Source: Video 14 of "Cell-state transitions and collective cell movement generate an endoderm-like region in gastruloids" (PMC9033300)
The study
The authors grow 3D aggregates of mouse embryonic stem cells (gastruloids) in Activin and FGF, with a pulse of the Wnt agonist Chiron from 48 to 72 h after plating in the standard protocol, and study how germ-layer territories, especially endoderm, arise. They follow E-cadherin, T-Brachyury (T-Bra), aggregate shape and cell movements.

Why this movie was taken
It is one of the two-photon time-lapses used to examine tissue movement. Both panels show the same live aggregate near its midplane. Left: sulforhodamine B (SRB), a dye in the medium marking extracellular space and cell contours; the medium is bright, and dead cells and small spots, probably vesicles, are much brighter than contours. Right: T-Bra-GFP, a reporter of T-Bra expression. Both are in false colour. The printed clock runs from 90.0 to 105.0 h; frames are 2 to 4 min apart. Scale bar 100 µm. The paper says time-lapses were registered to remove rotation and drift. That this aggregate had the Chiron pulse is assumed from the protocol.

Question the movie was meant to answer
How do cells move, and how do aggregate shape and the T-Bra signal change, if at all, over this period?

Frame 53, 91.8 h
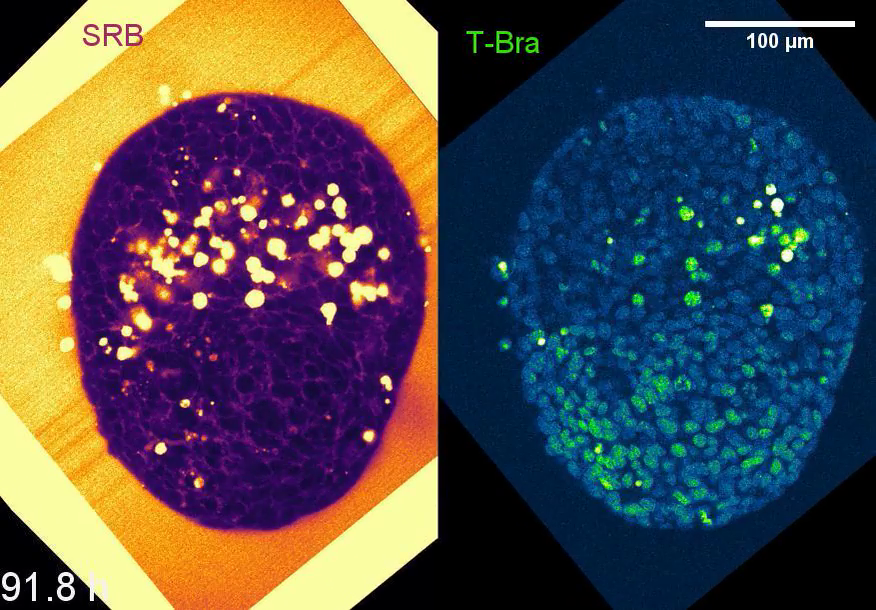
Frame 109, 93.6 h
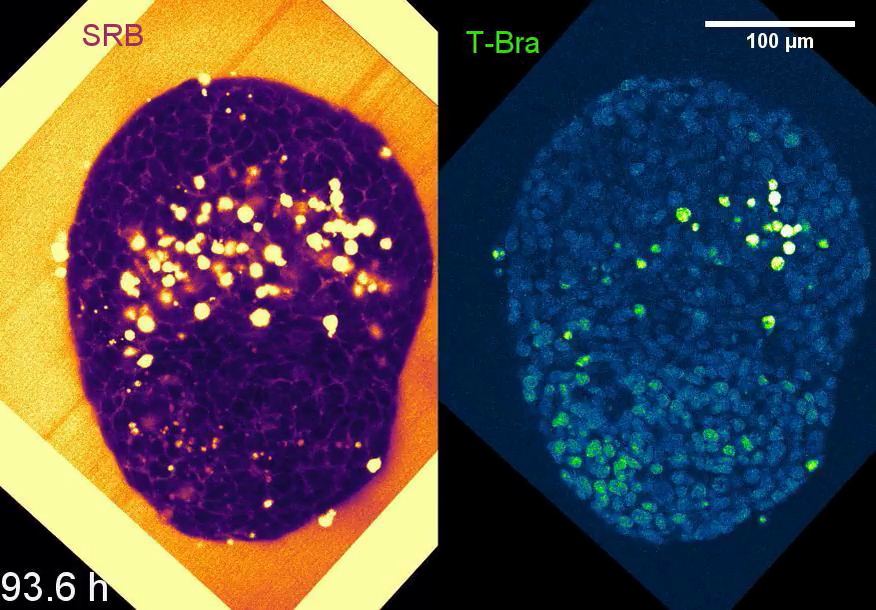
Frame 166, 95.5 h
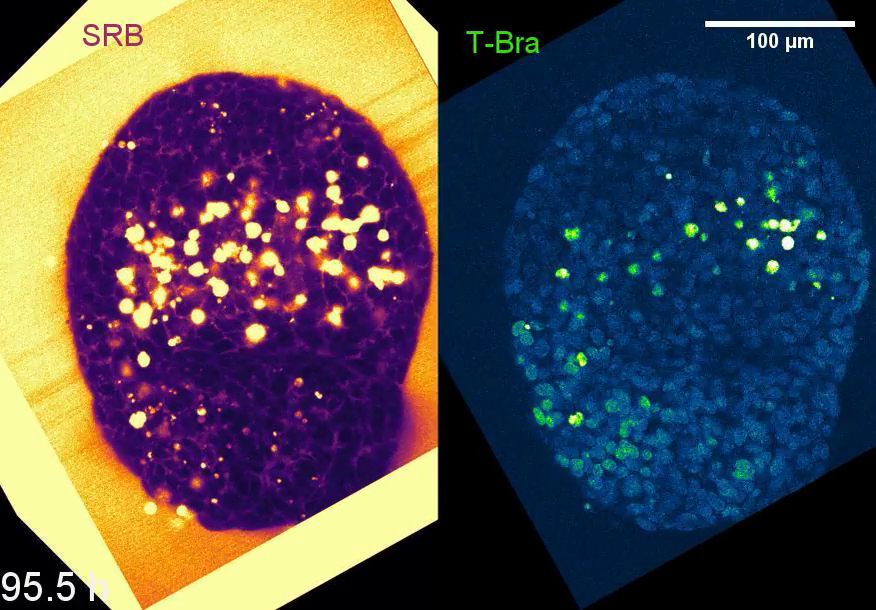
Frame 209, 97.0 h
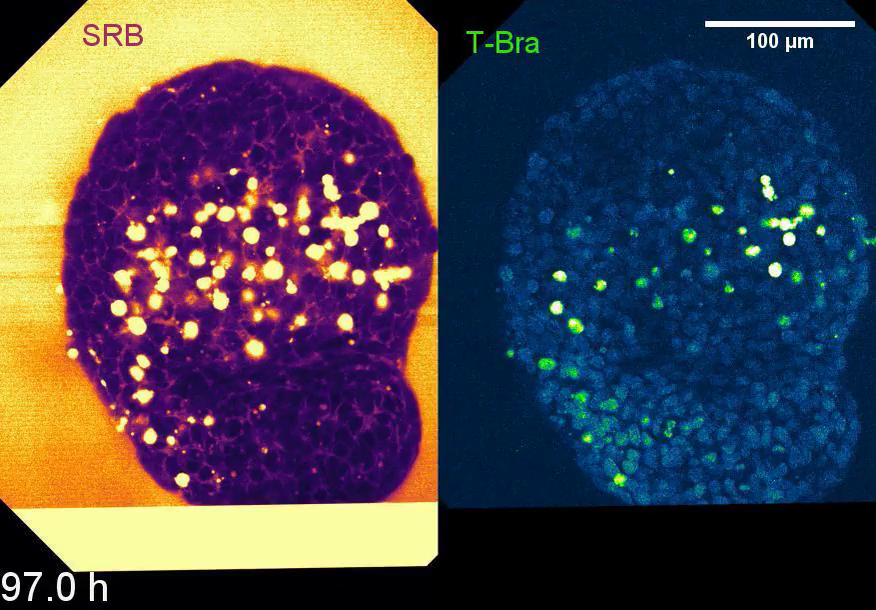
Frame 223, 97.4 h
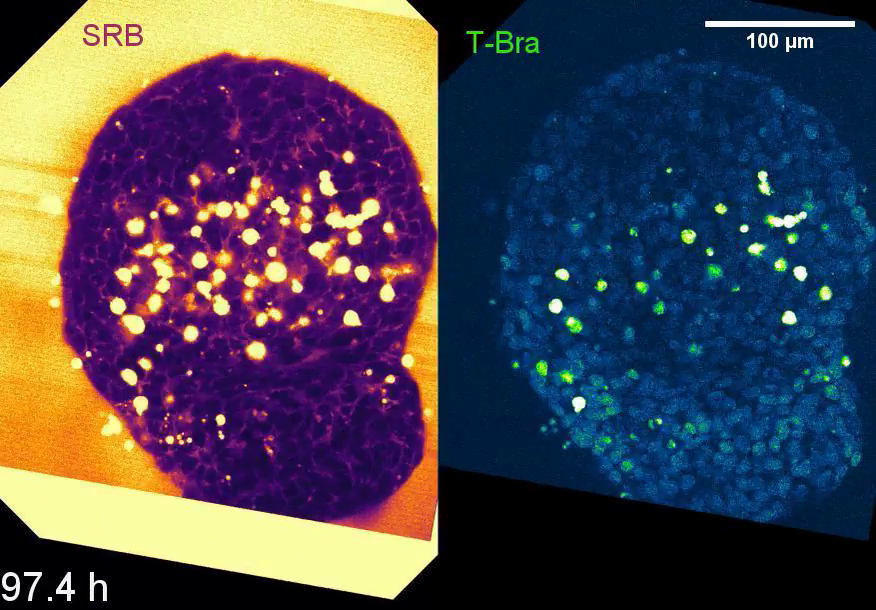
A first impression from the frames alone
Oblique internal stream in T-Bra tissue precedes a one-sided fold on the flank it heads for. Seen: interior nuclei and SRB contours of the T-Bra half move together, first as a slow swirl and then toward one flank and the pole. The dead-cell band stays nearly still. The waist appears on that flank at about 93.6 h and becomes a notch from 95.5 h, as the streaming slows from about 10-17 to 5-8 µm/h. Known: T-Bra cells often become more motile, and heterotypic boundaries can round up. Inference: directed inflow bulges one flank and a poorly mixing interface turns the bulge into a fold. This would be a chiral or off-axis form of the core-forward, rim-back flow reported in other gastruloids. Interfacial tension alone should bend the boundary more symmetrically. The plane drifts, so part of the sharpening is optical.

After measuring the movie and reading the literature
One-sided swirl precedes one-sided fold in gastruloids
In two of four measured movies of mouse stem-cell embryo models, the tail half turned as one lopsided swirl for hours before a notch formed on one side, but one of the other two also formed a one-sided notch without a lasting swirl, so a causal link is untested.

What is missing comes first. No perturbation, 3D track or multi-plane flow tests whether the swirl causes the fold. Two of four measured movies show a lasting swirl before a one-sided fold, and one of the other two folds on one side without it.

Between 90 and 94 h the T-Bra-rich half of this gastruloid moves collectively while the half with the dead-cell band stays nearly still. Relative to the head the tail moves at 9-13 µm/h, falling to 4-7 after 94 h. Cell contours and nuclei give the same map (r = 0.98 and 0.94). The first reader's observation stands for this aggregate and plane.

The flow is one clockwise swirl. Tissue beside the interface moves toward the right flank and the pole sweeps left, away from the later notch. Vorticity is positive in 17 of 17 windows and vanishes at about 94.2 h. The right flank indents from about 93.5 h and reaches 13-14 µm by 96 h, so much of the deepening comes after the swirl ends. Later sharpening coincides with abrupt decorrelation and is unreliable.

Rotation in the dish was removed by registration. The tail's rotation against the head does not follow it. About half of the flow variance is solid-body motion of the tail, and dim medium by the notch suggests overhanging tissue. A bend out of the plane is therefore not excluded.

Video 10 shows a stronger swirl for hours and then a right notch, though with left dents and leftward flow earlier, and a swirl that continues during folding. Videos 9 and 13 average to no net swirl and have two-sided waists at first. Yet Video 9 has about 2 h of counter-clockwise swirl with no one-sided fold, and Video 13 gains a deep right notch without a lasting swirl while its tail flows away from it. A swirl is thus neither clearly sufficient nor required. Shared clockwise sense in two aggregates of unknown viewing side says nothing about chirality.

The paper, the nearest one opened, reports flow to the tip with return along the rim, drawn as two loops. A lopsided version is not in the passages and figures examined. I regard the swirl as a new case of a known circulation, and its role in folding as an untested, modestly likely idea. Volumetric tracking of many gastruloids, scoring loop imbalance before the waist and then fold side, would decide it.

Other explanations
1) Registration or whole-body rotation. Dish rotation is large (10 to 52 degrees, down to 25, later over 100). Tail-versus-head rotation was positive in every 12-min window from 90.4 to 93.8 h while dish rotation reversed; over 35 windows rho = 0.08, p = 0.64, though r = 0.22 in the first 20. Unlikely as the whole cause (0.1).
2) The tail tilts or rolls as a solid body, partly out of plane. Rigid motion explains about 53% of tail flow variance. Dim medium and a blurred rim below the notch suggest overhanging tissue. Not excluded (0.35 as main driver of the notch).
3) Focus drift. Flow-corrected 3-min correlation is 0.82-0.90 in the tail before 96.6 h, similar to the head; mean divergence 0.00-0.08 /h. Slow drift is not excluded; it is unlikely to make the swirl and probably adds to the notch after 96.6 h.
4) Interfacial tension or neck thinning, side by chance. Fits the two-sided waists and Video 13's late notch without swirl. Not excluded (0.35).
5) Intrinsic handedness. Both lasting swirls are clockwise as displayed, but n = 2, viewing side uncontrolled, and Video 9 has counter-clockwise periods. Cannot be claimed.

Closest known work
Nearest paper opened: PMC9033300, in passages. Same: collective poleward flow with return at the rim in the same gastruloids. Left as new, within what was read: a single dominant loop in Videos 14 and 10, and its possible link to fold side.
Seen only as search openings, not opened: PMC12621816, agent model of gastruloid axis formation; PMC13752376, alternative routes to gastruloid elongation; PMC5702072, T/Bra polarity and elongation. None of the openings mentions a one-sided swirl or fold side.
A paper on Marangoni-like gastruloid flows from the same group is recalled from memory only. Searches 38 and 39 did not return it, so it is untested and could hold asymmetric flows. The literature check is therefore thin.

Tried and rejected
Left-flank concavity in Video 14 was measured and rejected (debris, frame edge). Automatic notch depth in Video 10 was noisy, with large values on both sides, mostly near the pole; its fold is judged by eye. A link between dish rotation and swirl was tested and not found. The first segmentation leaked into shaded medium and was replaced. Video 13 flow was computed only to about 91.2 h, so the deepening of its notch is not covered. Not run, needed for the stronger claim: single-nucleus tracks, flow in several planes of Video 10, flow in Videos 8 and 12, any non-pulsed control in two-photon.

